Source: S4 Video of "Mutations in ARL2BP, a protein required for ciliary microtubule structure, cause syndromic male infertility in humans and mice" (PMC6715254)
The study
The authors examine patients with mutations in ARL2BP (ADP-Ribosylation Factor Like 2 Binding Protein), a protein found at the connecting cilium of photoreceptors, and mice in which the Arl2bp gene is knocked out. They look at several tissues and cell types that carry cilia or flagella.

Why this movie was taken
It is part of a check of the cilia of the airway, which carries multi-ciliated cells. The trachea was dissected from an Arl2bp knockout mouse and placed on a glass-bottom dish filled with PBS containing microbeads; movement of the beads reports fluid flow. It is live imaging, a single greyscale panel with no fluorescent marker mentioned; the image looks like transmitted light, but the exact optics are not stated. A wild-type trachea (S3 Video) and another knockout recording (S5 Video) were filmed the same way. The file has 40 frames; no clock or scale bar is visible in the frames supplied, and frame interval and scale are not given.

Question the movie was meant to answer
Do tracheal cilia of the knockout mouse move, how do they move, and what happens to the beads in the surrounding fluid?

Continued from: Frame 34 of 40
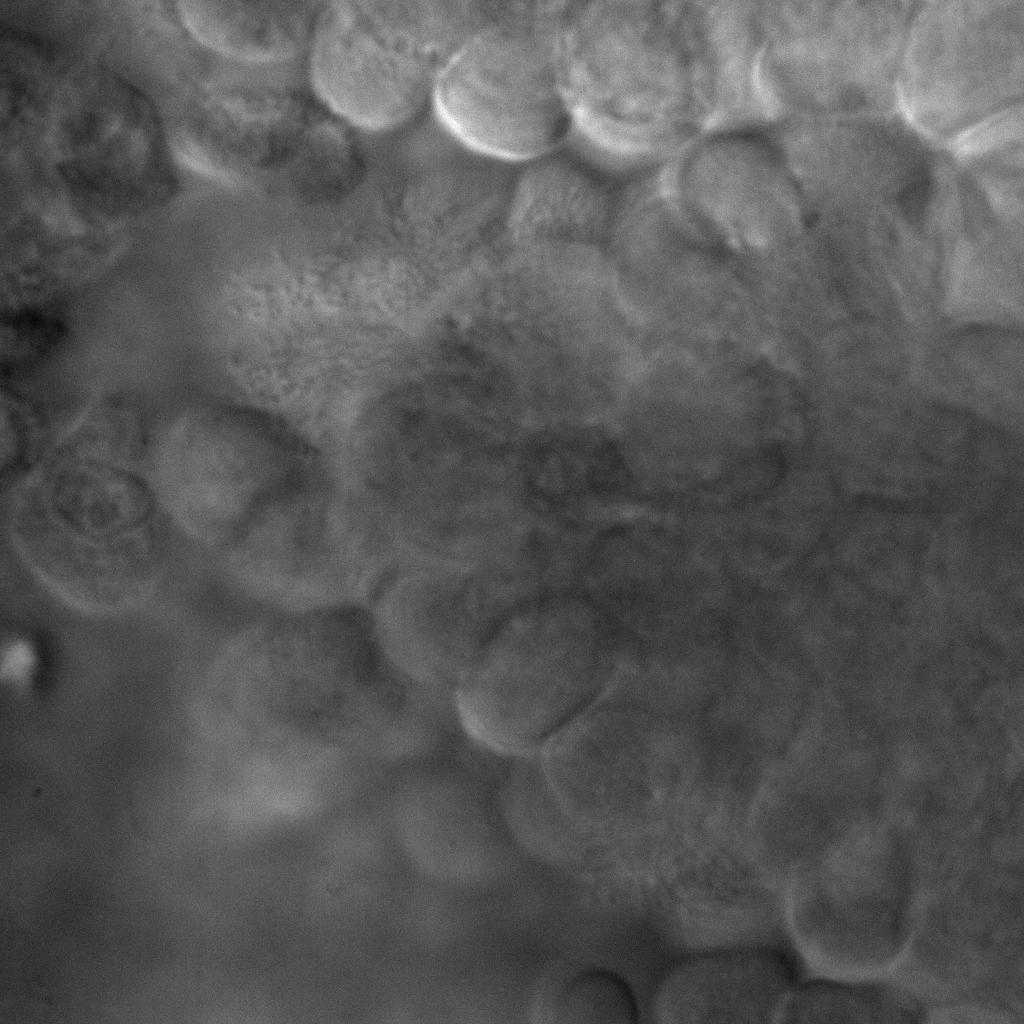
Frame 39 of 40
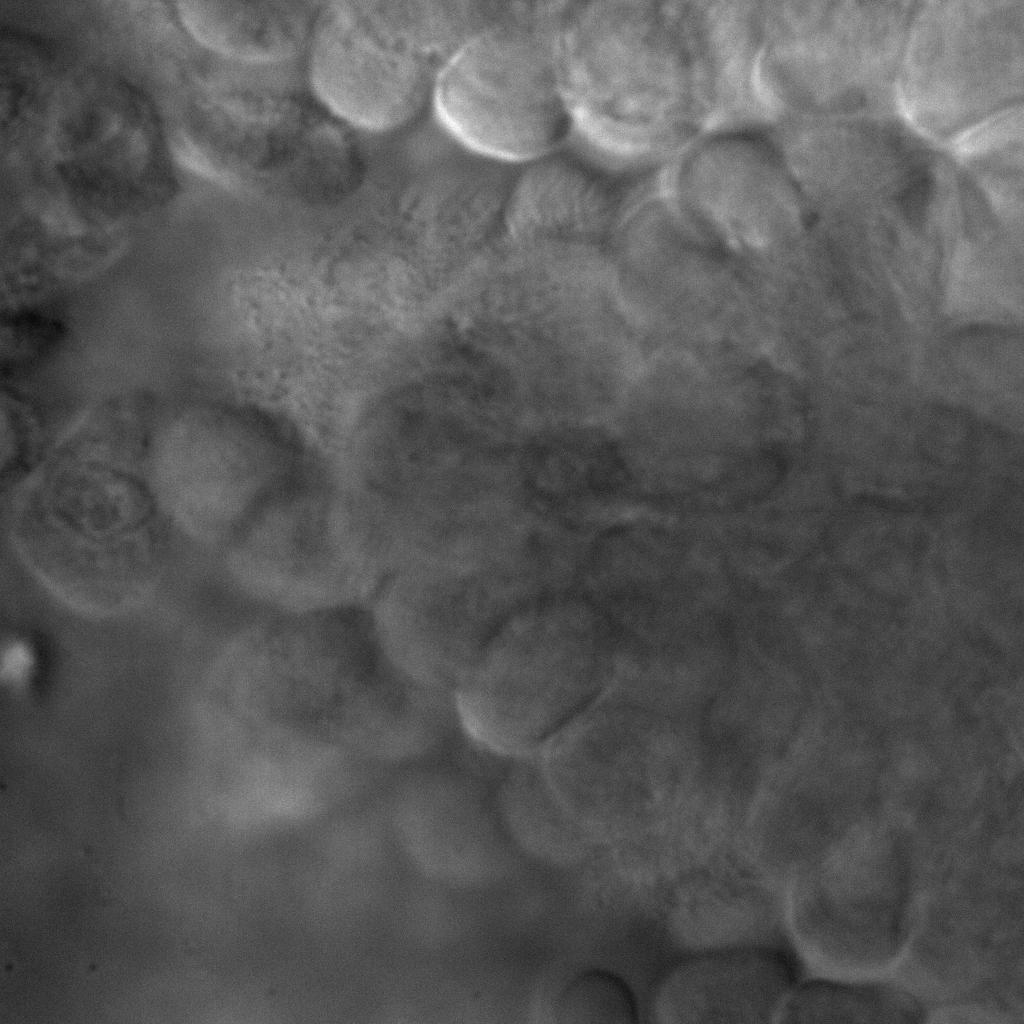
The knockout's multiciliated cells keep beating to the end of the recording, so motility is sustained. On the small domed cell, the cilia stand nearly upright, lean over, spread into curved shafts and gather again. The main field's upper margin passes through long shafts and a fan before ending mostly as dots, while its centre briefly lies over in parallel streaks. Groups of cilia thus remain out of step, and the lower tuft also keeps changing.

Sustained bending implies that working dynein motors reached these axonemes and that ATP is available to them. Loss of ARL2BP has apparently spared both in these cells, although subtler changes in frequency or waveform would need timed comparison with wild type.

More specks, probably beads, are sharp in the open fluid at the end; they could have been carried in or simply come into focus. One can be followed for most of the interval and creeps about a third of a cell width away from the epithelium, while the free filament straightens and turns almost in place. Slow local drift is possible, but one bead's path does not establish ciliary pumping.

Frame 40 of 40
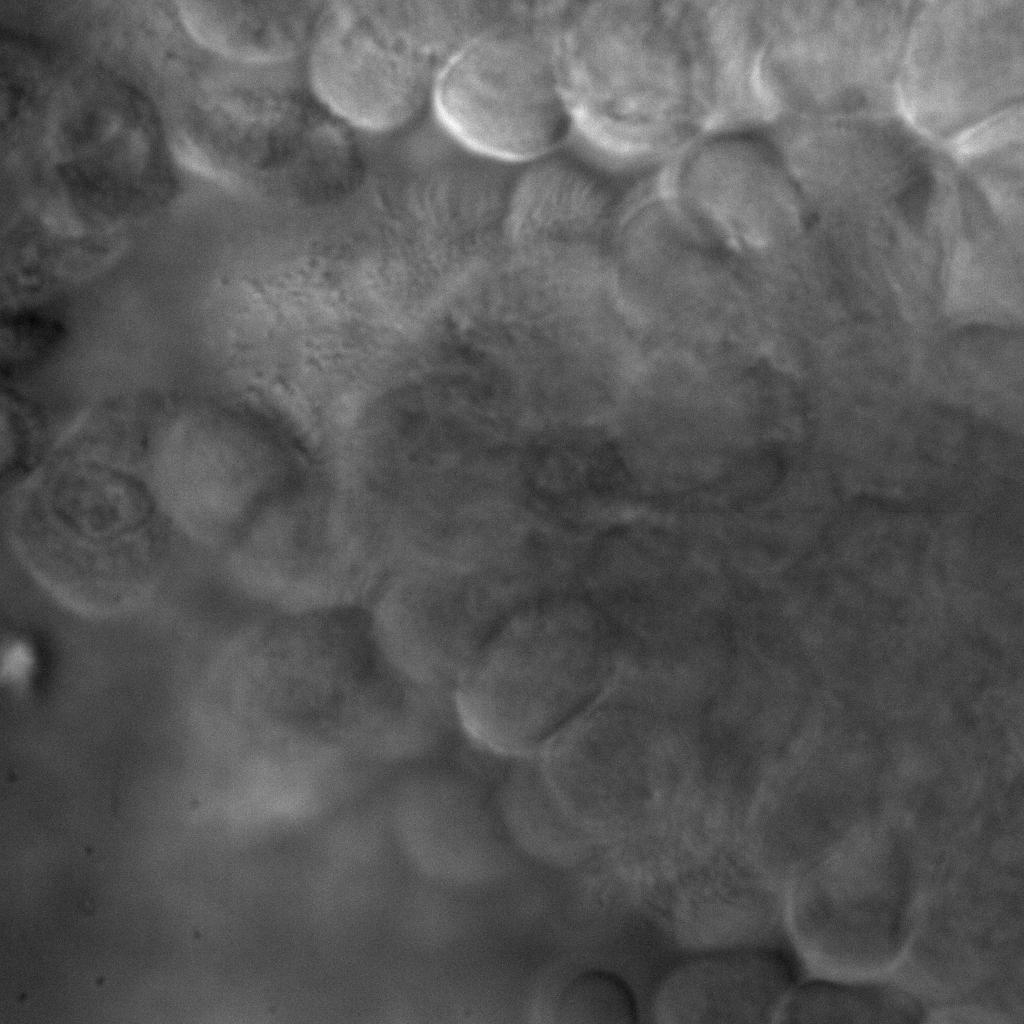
The knockout cilia are still in mid-stroke when the recording ends. Within one frame, the upper margin of the main field goes from mostly dots to a fan of long, splayed shafts, so the dotted state was one phase of the beat and not a halt. The small domed cell keeps its roughly parallel, slightly curved fringe, and the cell bodies hold still.

Looking back over the recording, cilia on the domed cell return to similar postures about every 5 to 6 frames, but those of the lower tuft only about every 9 to 10. One shared beat frequency would give the same apparent repeat everywhere, even if undersampled, so these separate patches probably beat at different frequencies and are not one coordinated sheet.

Several sharp specks in the open fluid can tentatively be paired across this last step. Each shifts by a fraction of a cell width or barely moves, and their directions disagree, as diffusion or weak, uneven flow would produce.

These airway cells thus built and moved cilia without ARL2BP. That does not make the protein dispensable for motile cilia: other work reports situs inversus in knockout mice and primary ciliary dyskinesia in a patient lacking ARL2BP (PMC13504459). Normal beat frequency and clearance would need timed comparison with the wild-type trachea.

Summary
Airway multiciliated cells move fluid with dense brushes of cilia. In normal epithelia, axonemal dyneins use ATP to slide microtubule doublets, and shared basal-body orientation aligns the strokes. In this Arl2bp knockout trachea, multiciliated cells had built plentiful cilia (frame 1). These shafts changed posture throughout the recording while the cell bodies held nearly still, so the movement was ciliary and not tissue drift. By frame 10, beating was visible in the main field, the neighbouring domed cell and a cleft between rounded cells, and the lower tuft was also active. Cilia swung widely by frame 15 and showed curved shafts by frame 19, as expected of active bending. Similar postures kept returning, about every 5 to 6 frames on the domed cell and every 9 to 10 in the lower tuft. The upper margin opened from dots into a fan between frames 39 and 40. Beads in the open fluid mostly jittered, with a few short drifts away from the epithelium. A free filament about as long as a cilium tumbled there almost in place (frames 19 to 40). With no frame interval, none of this converts to seconds or beat frequency.

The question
The movie answers the question partly. It shows clearly that knockout tracheal cilia move: frames 1, 10, 24, 34 and 40 catch the same cells with their shafts in different postures, and neighbouring frames show the changes continuing. The cilia bend, lean and straighten repeatedly, often parallel to their neighbours within a patch, but stroke direction, waveform and true frequency cannot be measured. The beads give a weak answer. A few moved the same way, away from the epithelium (around frames 14 to 23 and 33 to 39), but paired bead steps over the whole recording average to about 1% of a cell width per frame, not clearly different from zero. In the wild-type recording the same measurement finds a clear shared drift at least several times larger, if scale and frame interval match. The second knockout recording shows a slow shared drift, and its legend says beads move in one direction although some tufts are immotile. The comparison does not prove weak pumping here, because the wild-type beads lie directly beside a ciliated edge while these lie well away from the main field. Directed flow is neither established nor excluded.

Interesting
First, the domed multiciliated cell keeps beating although its apex bulges (frames 10, 34, 40). Dissection or osmotic stress may have rounded it without stopping its motors. Beating is clear, the cause of rounding uncertain. In other work, mouse tracheal cilia stay motile for up to two hours in simple saline (PMC13564408). Membrane-integrity dyes and comparison with wild type in culture medium could test this.

Second, the domed cell and the lower tuft repeat at different apparent rates. Undersampling would disguise a common frequency equally in both, so they probably beat at different true frequencies; I am fairly sure of the difference, not of its cause. Loss of ARL2BP, injury or ordinary variation between cells could explain it. High-speed imaging of knockout and wild type, plus basal-foot staining for orientation, would decide.

Third, the drifting filament may be a shed cilium (frames 31 to 40). Dissection could tear cilia off, or knockout axonemes could be fragile; bacterial or other debris is also possible. ARL2BP is reported to stabilise doublet microtubules in photoreceptor cilia (PMC13504459), so fragility is worth testing, but this is a guess from one object. Staining free filaments for acetylated tubulin and counting them in knockout and wild type would tell.

